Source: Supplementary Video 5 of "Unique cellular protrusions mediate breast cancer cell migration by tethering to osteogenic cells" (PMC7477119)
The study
The authors grow breast cancer cells together with bone-forming-lineage (osteogenic) cells and use live imaging, electron microscopy and migration assays to study how the two cell types interact and how the cancer cells move.

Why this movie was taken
It is one of several higher-magnification time-lapses of mixed cultures, made to look at individual cells of the two types over many hours. MCF-7 human breast cancer cells are fluorescently labelled green; osteoblasts are unlabelled and seen only in the grey transmitted-light image (the paper's osteoblasts are generally the human line hFOB 1.19; the line is not restated for this movie). The green marks cell identity and is not an activity sensor. No drug or gene knockdown is mentioned. Single panel, green overlaid on grey. The printed clock runs from 0d 0h 0m to 0d 22h 0m; with 90 frames this suggests roughly 15 min per frame, though the interval is not stated for this movie. Printed scale bar 100 µm. The microscope is not named for this movie.

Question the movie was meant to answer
How do individual MCF-7 cells and osteoblasts behave, in shape, contact and position, when they share a culture?

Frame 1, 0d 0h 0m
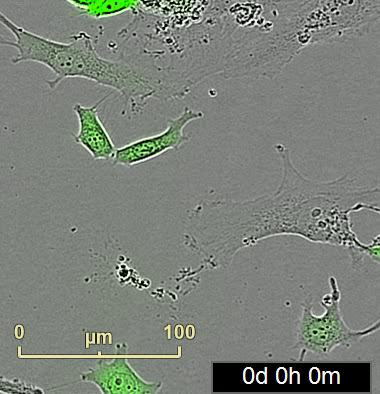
Two adherent cell types share this culture: MCF-7 cells, epithelial breast cancer cells identified by their label, and unlabelled osteoblasts, the matrix-depositing cells cancer meets in bone. Both grip the substrate through integrin adhesions, extend their edges by actin polymerisation and pull with actomyosin. MCF-7 cells usually hold together through E-cadherin in compact islands, so the movie asks whether they stay clustered, scatter, or engage osteoblasts when the two types mix.

At the start the culture is sparse, with ample free substrate. The osteoblasts are very thin and spread, one more than 100 µm long, with granules or vesicles crowded near its nucleus. Its smooth, concave margin suggests contractile tension between anchored points. The labelled cells are smaller, and several are elongated or stellate rather than cobblestone-like. Two touch end to end, while another extends long, thin processes that could be exploratory protrusions or retraction fibres. Contact between types seems already established where the osteoblast's tapered process reaches a labelled cell at the field's edge.

Label strength varies widely. The large, faintly labelled cell overlapping the upper osteoblast could be a weakly labelled MCF-7 cell or, less certainly, an osteoblast that acquired label. One still frame cannot show who is moving.

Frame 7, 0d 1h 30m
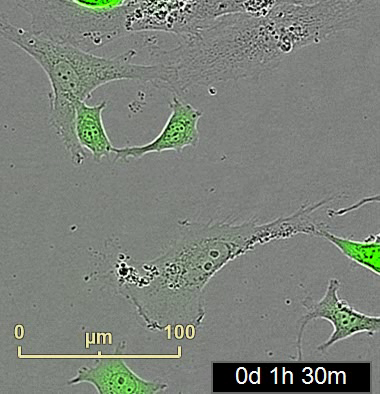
The osteoblast is migrating as a polarised cell, faster than the labelled cells whose bodies can be tracked here. Its nucleus travels about 70 µm in 90 minutes behind a broad advancing lamella, while the granule-rich region trails and is drawn into a narrow tail. Actin polymerisation probably pushes the front while myosin contraction pulls the rear. The front reaches the debris and overlaps it, though uptake cannot be judged.

A brightly labelled MCF-7 cell moves in behind the tail, its tip at or close to contact. It could be following the osteoblast, being pulled, or moving independently. The unlabelled process beside it has lost contact with the osteoblast.

The two touching MCF-7 cells draw apart but stay joined by a thin extension, suggesting a junction that resists tension. Meanwhile, the faintly labelled cell sends a new protrusion down beside one of them. The lower stellate cell shifts away from a lengthening curved strand, which favours a retraction fibre there.

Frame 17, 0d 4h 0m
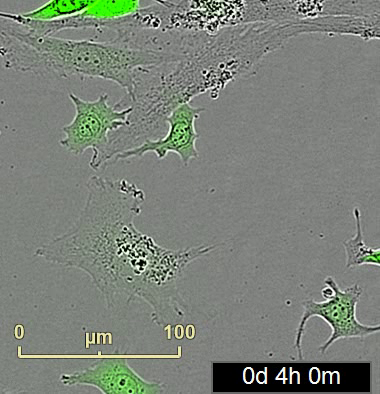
The lower osteoblast changes from a streamlined migrating cell into a broad, multipolar one. Its tail detaches from near the bright MCF-7 cell by 2h and shortens, while ruffling edges fan out and a new lobe turns toward the MCF-7 pair. Rear release has probably freed membrane and tension for this repolarisation. It also gathers the debris its front reached: the loose clump leaves its resting place, moves about 10 µm inward and by 3h15 lies over the nuclear region among the cell's own granules. That favours uptake, though firm attachment to the upper surface would look the same. The bright MCF-7 cell withdraws in the opposite direction, so this brief contact led to neither lasting attachment nor following.

The MCF-7 pair loses its last link by about 2h15, so that junction was weak or transient. Only afterwards does the upper osteoblast's thin lamella fill the gap between them, arguing against it wedging them apart. Both cells now border or overlap it: cancer-cell contact has given way to osteoblast contact. The faintly labelled cell withdraws its downward protrusion.

The lower stellate cell barely moves, and its curved strand persists and thickens, which suggests a maintained process rather than the retraction fibre proposed earlier.

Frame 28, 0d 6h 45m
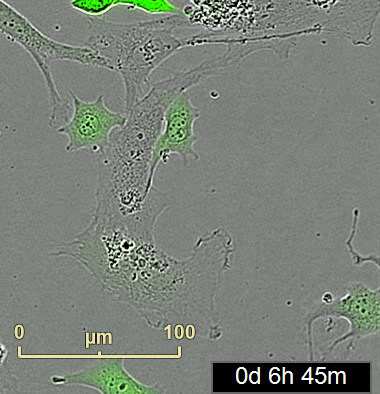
The two osteoblasts meet and then respond differently. The lower one's lobe reaches the upper one's lamella by about 4h30. Strands and gaps appear between them by 5h30, as if the contact were under tension, and by 6h15 a broad new lamella opens on its far side. This resembles contact inhibition of locomotion, in which contact suppresses protrusion locally, though the cells still overlap.

The upper osteoblast keeps going, its cell body streaming between the two MCF-7 cells. Its granules advance some 90 µm and end up ahead of the nucleus, so granule position does not reliably mark the rear. Another osteoblast follows, trailing a long tail.

Those two MCF-7 bodies barely move. One cell's side process swings round to lie along the passing osteoblast, suggesting that it adheres and is towed, or is guided by that edge. A brightly labelled MCF-7 cell at the upper edge changes far more: between 4h30 and 4h45 it lets go of the faintly labelled cell and retracts roughly 40 µm, is round by 5h, and only begins to flatten by 6h45. Mitotic rounding would fit, but the field cuts through the cell and no daughter pair is seen.

The faintly labelled cell narrows and withdraws, leaving a branch beside the other MCF-7 cell. Since the lower osteoblast also shows faint signal, weak label alone cannot identify that cell.

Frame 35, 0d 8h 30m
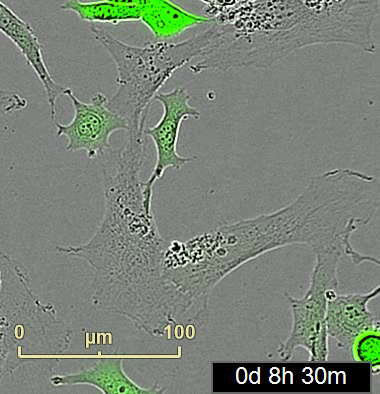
The lower osteoblast completes its turn and migrates away from the other osteoblast, strengthening the contact-inhibition reading. Its new lamella becomes the sole front and advances about 90 µm, its nucleus follows some 50 µm, and the granules trail again. The upper osteoblast spreads into the vacated ground, having released its long tail by 7h30, while its rear thins to a narrow neck between the two MCF-7 cells.

Those MCF-7 bodies still hardly travel. The one beside the neck narrows, and its process shortens before re-extending along the osteoblast's edge, which favours active, edge-guided protrusion over simple towing. The faintly labelled cell loses its branch toward the osteoblasts and only intermittently touches the other MCF-7 cell.

A second weakly labelled cell, probably MCF-7, ruffles in beside the lower stellate cell. The two now lie side by side, and the newcomer reaches the osteoblast's lamella. The stellate cell's strand may have persisted because it touched this neighbour. A round, bright cell appears nearby; mitosis and loose attachment are both possible.

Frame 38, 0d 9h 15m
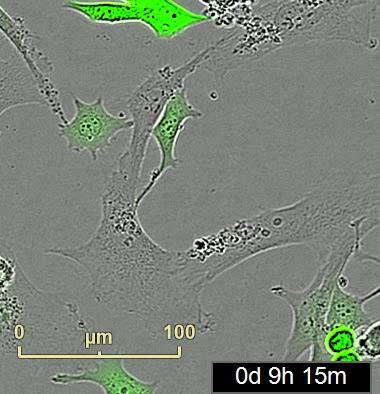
One labelled MCF-7 cell probably divides here, favouring mitosis over loose attachment for the round cell noted earlier. It stays a single sphere about 20 µm across through 9h, then by 9h15 two touching spheres of about 16 µm occupy its place, close to what halving the volume predicts. A second round cell moving in from the cropped edge is less likely but possible. Actomyosin probably rounded the cell and then cleaved it. The flat neighbours stay spread and side by side, so division can proceed amid contact.

The lower osteoblast keeps migrating away: its nucleus advances about 30 µm, and its granules string out behind, while its rear still touches the other osteoblast. A third osteoblast, the follower, moves out from beneath the bright pair and narrows as it enters the gap between the two MCF-7 cells, whose bodies barely move. So the osteoblasts use the same gap one after another. One MCF-7 process becomes a thin, straight strand ending at the leading osteoblast's edge, suggesting an adherent contact under tension. The faintly labelled cell thins into a granule-filled tail touching the other MCF-7 cell.

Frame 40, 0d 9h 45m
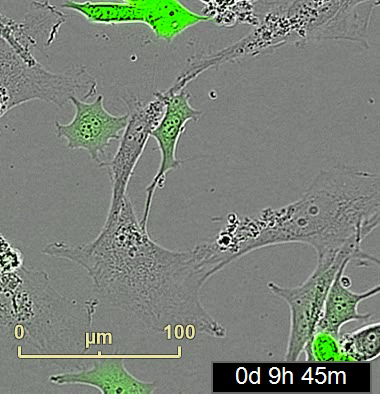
The two bright products of the probable MCF-7 division begin to respread, strengthening the mitosis reading. They are still round at 9h30; by 9h45 the visible one has become oval and lost most of its halo, as expected when a daughter rebuilds adhesions and flattens.

The faintly labelled cell breaks contact with the left-hand MCF-7 cell. Its tail tip recoils about 30 µm in the first 15 minutes, then slows, suggesting that a stretched adhesion released. An unlabelled osteoblast's lamella advances some 30 µm to the same MCF-7 cell's spikes, so one neighbour replaces another while that MCF-7 body stays put.

The follower osteoblast works through the gap between the MCF-7 cells, its nucleus and granules advancing about 20 µm behind the osteoblast ahead. The other MCF-7 cell's strand lengthens from roughly 30 to 45 µm with its tip still on the leading osteoblast's shifting edge, which now makes towing more plausible, though active extension remains possible. At that cell's far end a thin, granule-bearing process of another osteoblast-like cell now reaches it, so it touches osteoblasts at both ends.

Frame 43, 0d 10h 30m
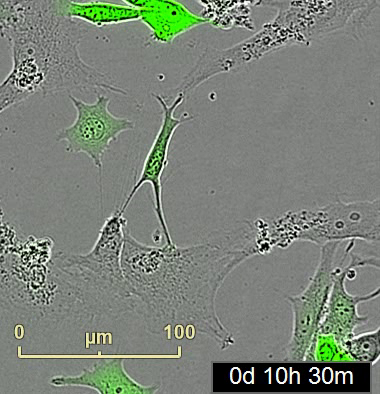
The trailing osteoblast releases its rear and probably drags an MCF-7 cell with it, the strongest evidence here for mechanical coupling between the types. Through 10h15 the osteoblast stretches into a narrow strip between the two MCF-7 cells; by 10h30 its rear has jumped about 65 µm, as expected when adhesions fail under actomyosin tension. A seam beside the leading osteoblast supports their being separate cells.

In those same 15 minutes the right-hand MCF-7 body, nearly stationary for hours, narrows and shifts about 25 µm the same way. A new taut process joins it to the recoiled rear, while its older strand stays on the leading osteoblast. Its far end still holds in two prongs. This abrupt, matched movement favours towing over active migration, though its own contraction could contribute. The left-hand MCF-7 cell keeps its place; only fine fibres, probably retraction fibres, run from its vicinity toward the departed osteoblast.

The visible daughter becomes angular as it respreads.

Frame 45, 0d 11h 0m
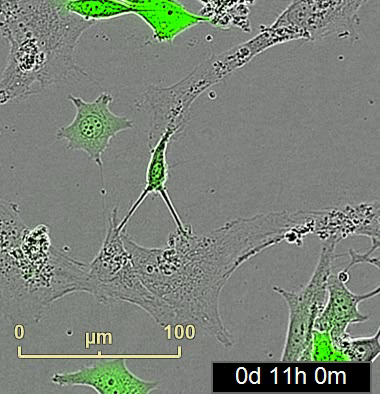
The right-hand MCF-7 cell now completes the move begun by the tug: its body shifts roughly another 10 µm, mostly by 10h45, then its pronged far end collapses and retracts about 20 µm in all. Its body shortens while both processes stay straight and attached to osteoblasts. The older process shortens, and the osteoblast edge at its tip shifts toward the cancer cell. This qualifies simple towing: the MCF-7 cell's own actomyosin probably pulls too, making force two-way.

The granule-filled, osteoblast-like process that has touched the MCF-7 cell's far end since about 9h45 extends some 30 µm and fans out as that end retreats, so the two stay in touch or overlap. That widening favours active protrusion over passive dragging.

The recoiled osteoblast respreads and its granules move inward, while its outer margin becomes concave. The lower osteoblast keeps leaving, drawing out a granule-lined tail. The left-hand MCF-7 cell stays put as the osteoblast lamella beside it withdraws, another transient encounter.

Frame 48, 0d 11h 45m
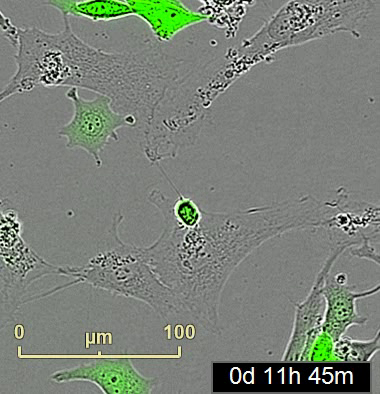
The right-hand MCF-7 cell finishes reeling itself onto the osteoblasts and rounds up. Its body travels about 35 µm, mostly by 11h30, as its processes shorten or thin. By 11h45 it is a bright-rimmed oval roughly 16 by 20 µm, seated at the leading osteoblast's edge. Its own actomyosin probably hauls on anchored contacts, strengthening the two-way-force reading. Rounding could reflect lost substrate adhesion or mitotic entry; stress or early death remains possible.

The osteoblast-like process above follows the cell until about 11h15, then stops, and they draw apart along a thin thread some 25 µm long, so that contact resists complete separation.

The upper-left osteoblast re-advances its lamella by some 45 µm past the stationary left-hand MCF-7 cell and meets that process by about 11h30. The withdrawal noted earlier was therefore a pause, not the end of the encounter. The departing lower osteoblast's granules clear from its tail, leaving a thin, concave edge.

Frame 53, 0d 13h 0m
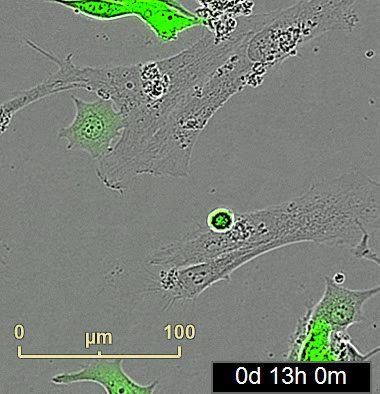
The rounded MCF-7 cell loses its last visible tie to the upper osteoblasts and is probably carried by the osteoblast it sits on. Its thread fades by about 12h30; the cell shifts about 20 µm alongside that osteoblast's moving granules and becomes nearly spherical, which fits passenger transport better than crawling. It stays single, so mitosis remains unproven; loss of substrate adhesion or stress is equally possible.

The carrier and its osteoblast partner elongate side by side. The partner separates from the departing cell at the left by 12h, pulls in its rear, and its nucleus advances about 40 µm. Their concave shared flank suggests actomyosin tension, while a lamella spreads ahead.

The upper-left osteoblast streams past the stationary left-hand MCF-7 cell: its granules travel about 60 µm, its rear thins, and its lamella aligns with the granule-filled process. Contact therefore need not tow a spread, well-anchored cancer cell.

Beside the stellate cell, the flat neighbour's long process retracts, mostly by 12h, as the brighter daughter spreads along it.

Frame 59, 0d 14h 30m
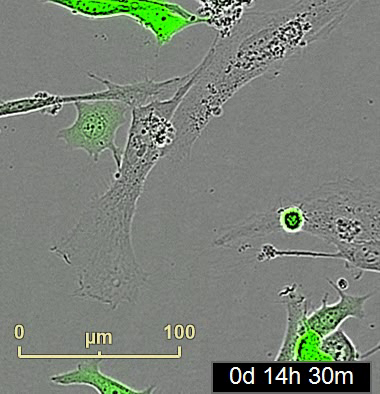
The two lower osteoblasts migrate away together but at different rhythms, and the rounded MCF-7 cell travels with its carrier while slipping rearward on it. The cancer cell moves about 45 µm, at an uneven 4 to 11 µm per 15 minutes, as the carrier's granules advance about 65 µm, consistent with imperfectly coupled passenger transport. Its surface grows short spikes, possibly blebs or retraction fibres. After almost three hours round without dividing, normal mitosis is less likely than lost adhesion or stress; retained label argues against membrane rupture.

The partner's nucleus advances about 105 µm, fastest before 14h, drawing its rear into a granule-tipped cable. That tip recoils about 35 µm after 14h15, suggesting that a tensioned adhesion released.

The upper-left osteoblast repolarises downward, extending its lamella some 70 µm and narrowing beside the left-hand MCF-7 cell. That body stays anchored, but a process lengthens along the osteoblast's flank, pulled or edge-guided. A spindle-shaped, granule-bearing cell slides in above it. This newcomer carries faint label, well above the neighbouring osteoblasts and similar to the cell that left on that side around 10h; it could be a weakly labelled MCF-7 cell or a faintly labelled osteoblast. One stationary cancer cell thus borders a succession of migrating neighbours.

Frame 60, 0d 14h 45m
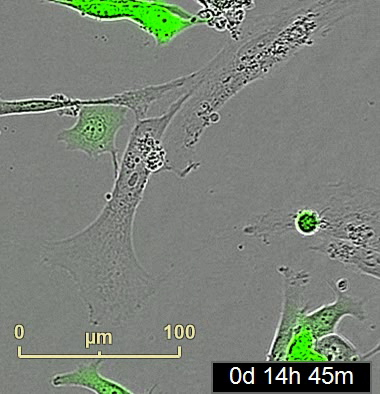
The partner osteoblast finishes releasing its rear: its granule-tipped cable collapses into the cell body, the granules jumping about 45 µm in 15 minutes while the nucleus barely moves. That mismatch favours elastic recoil plus actomyosin contraction of the tail over a body hauling its rear forward. The carrier osteoblast draws in its own tail by about 20 µm. The rounded MCF-7 cell moves about 10 µm with it, similar to the carrier's granules, so the earlier rearward slip has paused, which strengthens the passenger reading.

The upper-left osteoblast keeps moving downward. Its granules advance about 16 µm, and its front fans out between concave flanks. A small particle at the tip of the left-hand MCF-7 cell's process shifts about 15 µm along with the osteoblast, but the process does not follow. This argues against firm towing there and suggests a sliding or weak contact.

Among the lower MCF-7 cells, the flat, weakly labelled one pushes its ruffling front about 12 µm into open substrate.

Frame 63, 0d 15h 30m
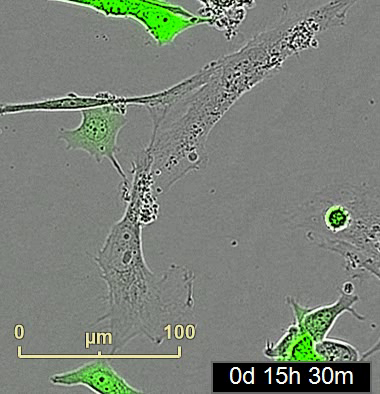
The flat, weakly labelled lower MCF-7 cell abandons its advance. By 15h its side lifts into a thick, bright-edged body while its front backs up about 13 µm. The front thins to a fibre by 15h15, then collapses, giving about 36 µm of retreat in all. Adhesion failure under actomyosin tension probably drives this; no osteoblast visibly touches the front, so contact is an unlikely trigger. Spikes on its far side could be retraction fibres or new protrusions.

The upper-left osteoblast frees its rear, and its nucleus advances about 48 µm against 31 µm for its granules. Its left lamella withdraws as a ruffling lobe opens on the other flank, so it is steering. Its follower spreads into the vacated ground.

The left-hand MCF-7 body stays put, but its process lengthens slightly and swings after the narrowing osteoblast flank, suggesting light adhesion or guidance. The rounded MCF-7 cell moves another 19 µm as its carrier's tail withdraws, continuing passenger transport.

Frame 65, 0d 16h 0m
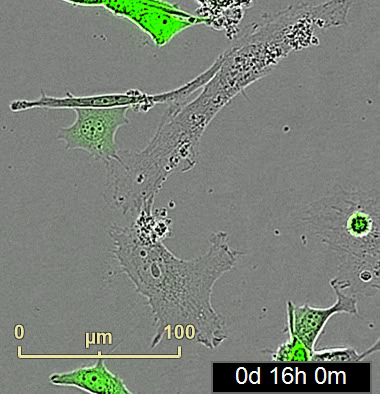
The leading lower-left osteoblast completes its turn: the ruffling lobe grows about 25 µm farther, a concave edge forms between two front lobes, and the nucleus follows by about 20 µm. Its left flank narrows to a spike, so actin-driven protrusion probably now dominates on the new side while contractile tension holds the margin between adhesions.

The faintly labelled, granule-bearing spindle cell, whose type remains uncertain, slides about 20 µm over the upper edge of the left-hand MCF-7 cell along its neighbour osteoblast. Its rear, stretched beyond the field until 15h45, springs free by 16h. That MCF-7 body stays anchored, while its process thins and shortens as the follower's lamella reaches it. Failing to follow the departing osteoblast again argues for weak coupling.

By contrast, the rounded MCF-7 cell travels another 14 µm, mostly by 15h45, as its carrier's rear withdraws. Below, the stellate MCF-7 cell branches toward the carrier, and the flat neighbour's retreating side grows small blebs, consistent with cortical contraction.

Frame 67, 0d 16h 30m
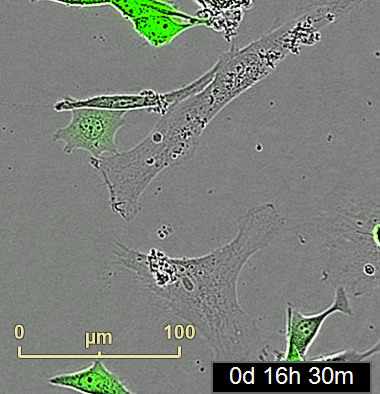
The leading lower-left osteoblast commits to its turn: its two front lobes join one broad lamella, whose upper lobe extends about 35 µm, and the nucleus follows steadily by about 22 µm. The old downward spike is gone by 16h15, and granules close on the nucleus from behind as the rear shortens, consistent with protrusion at the new front and contraction behind.

By 16h15 this osteoblast has lost contact with its follower, opening a clear gap. The follower does not close it; its ragged lamella becomes a narrow, concave-sided front ruffling mainly beside the left-hand MCF-7 cell. That cancer cell stays anchored while the faintly labelled spindle cell slides past, its tail shortening about 27 µm, mostly before 16h15, again suggesting rear recoil after release.

The rounded MCF-7 cell reaches the edge of the field with its carrier's withdrawing rear and is only partly in view by 16h30, still round. The stellate MCF-7 cell's branch narrows to a small fan, so its reach toward the carrier is not maintained as a broad contact.

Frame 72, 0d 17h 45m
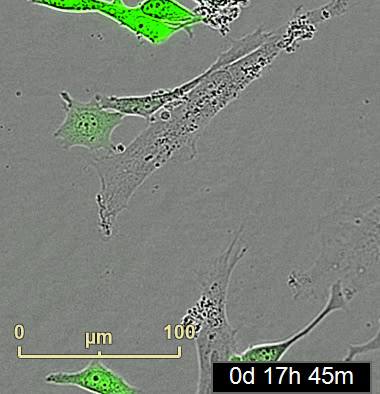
The lower-left osteoblast reverses the front choice reported earlier: its upper lobe proves transient. By 17h the broad lobe narrows, then collapses into fine, probably retraction fibres, while the nucleus travels about 40 µm toward the lower lobe and the granules trail behind. Competing protrusions thus shared one cell until tension and adhesion loss probably eliminated one.

This brings it beside the stellate MCF-7 cell, whose body shifts about 28 µm toward it while its fan stays anchored near the carrier osteoblast's edge, stretching the process between them to about 50 µm. Most of this movement comes after 16h45, alongside collapse of the cell's upright spike, so active migration or a pull are both plausible. The flat neighbour's process withdraws, opening a gap.

The faintly labelled spindle cell's rear jumps about 23 µm between 16h45 and 17h, clearing most of the stationary left-hand MCF-7 cell, as expected from another adhesion release. The rounded MCF-7 cell stays at the field's edge as a sliver until 17h15 and is out of sight at 17h30 and 17h45, while part of its carrier's lamella remains in view.

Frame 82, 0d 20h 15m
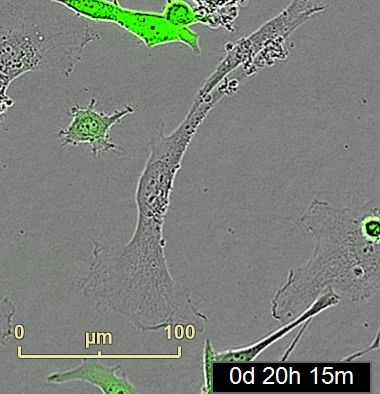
The follower osteoblast repolarises into a persistent migrator: its front broadens into an ~80 µm fan, mostly after 19h, and its nucleus advances roughly 75 µm while its rear thins into a long, concave-sided strip, consistent with actin protrusion ahead and actomyosin tension behind. The faintly labelled spindle cell withdraws the opposite way along it.

These departures strip the left-hand MCF-7 cell of both neighbours by about 19h30. It stays fully spread through 20h, then loses about 28% of its area by 20h15, leaving spikes, probably retraction fibres. Because contraction lags separation, direct pulling is unlikely; weakened adhesion or early mitotic rounding is possible. One bright upper MCF-7 cell also rounds after 19h45, a candidate for mitosis.

The lower-left osteoblast leaves by about 19h. The stellate MCF-7 cell does not follow, keeping its process on the carrier and a second protrusion along the osteoblast's former flank. The carrier ruffles farther back into view, and a round labelled cell reappears on it at 18h, at the same place and only about half an hour after the passenger was lost from sight. It is therefore very probably the same cell, still round and undivided.

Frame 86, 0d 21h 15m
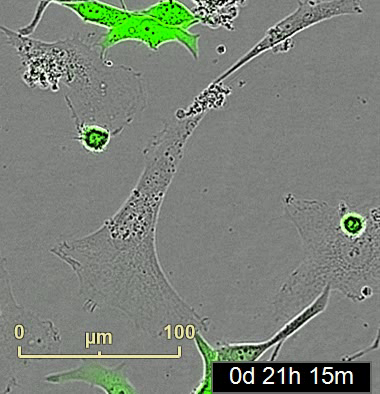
The left-hand MCF-7 cell gives up its spread form, and an osteoblast then arrives beside it. Its spikes shorten and it becomes a halo-rimmed sphere about 16 µm across, mostly between 20h45 and 21h15. Rounding starts before the upper-left osteoblast's lamella, advancing roughly 35 µm, reaches it, so contact did not trigger this. Mitotic entry or weakened adhesion both remain possible.

The rounded upper MCF-7 cell flattens again by 21h with no daughter pair visible, making the earlier mitosis suggestion less likely, though crowded neighbours could hide one.

The follower osteoblast's rear granules move forward about 48 µm, accelerating after 20h45, consistent with rear contraction. The spindle cell thins and slides off it. The follower's front spreads sideways, while its right corner meets or nearly meets the stellate MCF-7 cell's upright process.

The carrier withdraws its lower lobe, yet the stellate cell's other process stays at its edge and thickens, favouring active filling over passive stretching. The probable passenger shifts about 13 µm, still round.

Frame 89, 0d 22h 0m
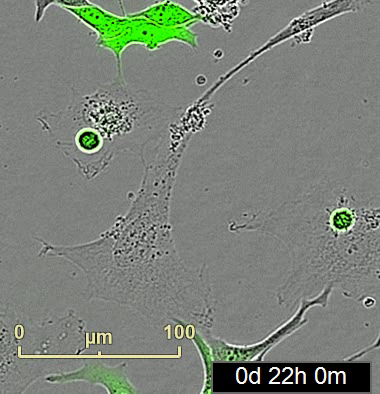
The rounded left-hand MCF-7 cell becomes surrounded by the upper-left osteoblast and is jostled rather than carried. As the lamella fans past it, the cancer cell shifts about 12 µm sideways by 21h30, then about 9 µm back by 22h, ending only some 4 µm from where it began while the osteoblast's granules advance about 50 µm. Such easy displacement suggests that little of its former anchorage remains. Whether the lamella passes over or under it cannot be judged. The cell loses its remaining spikes and becomes a smooth sphere, still undivided when the movie ends, so mitotic entry and detachment both remain open.

The osteoblast's granule-lined tail retracts after 21h45, probably rear release, as its right edge meets the follower osteoblast. A bright upper MCF-7 cell's process lengthens about 20 µm with its tip staying near the osteoblast's margin, either towed or guided.

The carrier extends a new front about 38 µm, yet its probable passenger moves only about 7 µm, as expected if protrusion precedes body movement. The stellate cell keeps its process at the carrier's edge. The spindle cell still touches the follower through a lengthening tail, so its earlier "sliding off" was incomplete.

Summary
MCF-7 cells and osteoblasts share a substrate as mechanically different neighbours. Osteoblasts advance broad lamellae, probably by actin polymerisation, and release stretched rears, probably through actomyosin tension. They repolarise often: one gathered up debris, then turned away after meeting another osteoblast (4h30–8h30), resembling contact inhibition of locomotion. MCF-7 bodies mostly stayed anchored while their processes explored. One touching MCF-7 pair separated by 2h15, and osteoblasts streamed between its members. A labelled cell probably divided by 9h15, its visible daughter respreading by 9h45.

The strongest coupling came at 10h15–10h30, when an osteoblast's rear recoiled about 65 µm and the right-hand MCF-7 cell shifted about 20 µm the same way. That cell drew itself in, rounded by 11h45, and rode its carrier about 120 µm to the field's edge. It was out of sight only around 17h30–17h45; very probably the same round cell was back by 18h and stayed round to 22h. The left-hand MCF-7 cell stayed put while several neighbours passed, lost both remaining ones by 19h30, and was a sphere by 21h15. An osteoblast's lamella surrounded it by 22h, nudging it about 12 µm and back.

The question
The movie answers this partly. Osteoblasts are large, changeable and fast, often travelling tens of micrometres per hour. MCF-7 cells are smaller, mostly spindle-shaped or stellate, and move little until pulled, contracted or carried. Contacts between the types range from sliding past (left-hand cell, 13h and 16h) to adherent strands (9h15), apparent towing (10h15–10h30) and passenger transport (13h–16h). MCF-7 cells can separate, yet the bright upper group remains together at 22h, so scattering is not universal. In the same paper's movie of MCF-7 cells alone (Supplementary Video 1), cells are also often single, stellate and long-processed, and some are round, yet their front advances only about 0.1 mm in two days. Osteoblasts are therefore not needed for those shapes; long displacement is the better candidate for an osteoblast effect. That culture differs in density and sampling, so it is not a matched control. Few cells, a cropped field and ambiguous weak label also limit this movie.

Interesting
1. Two MCF-7 cells ended round beside osteoblast granules. One, very probably a single cell throughout, stayed round and undivided for about ten hours. This could mean survival without substrate adhesion, mitotic arrest, early death or engulfment. Rounding is certain; its cause is not, because cells that lose adhesion round up through much the same actomyosin remodelling, leaving retraction fibres, as cells entering mitosis (PMC10165398). At least two other MCF-7 cells here rounded and flattened again without a visible daughter pair. Confocal stacks, caspase and viability dyes, and phospho-histone H3 staining would separate these.

2. An osteoblast's rear release moved an attached MCF-7 cell, which then pulled itself inward, suggesting load-bearing heterotypic junctions with force from both sides. This is one event here, but Supplementary Video 4 shows a similar sequence: strand to a departing osteoblast, shortening, rounding and transport, with a touching pair of round cells on the osteoblast at the end. My confidence is therefore moderate to good. MCF-7 cells can form heterotypic adhesions with fibroblasts (PMC3296689), though no movie here identifies the molecule. Laser-cutting the strand, traction-force microscopy, and cadherin or myosin inhibition in each type separately would test it.

3. The spindle cell, the lower osteoblast and the early faint cell carry similar weak label, several-fold above background, while other osteoblasts show almost none. This could be label transfer, weakly labelled MCF-7 cells, or bleed-through and autofluorescence. I have low confidence in transfer. Osteoblast-only controls, a second nuclear marker in the osteoblasts, and species- or lineage-specific staining would resolve it.

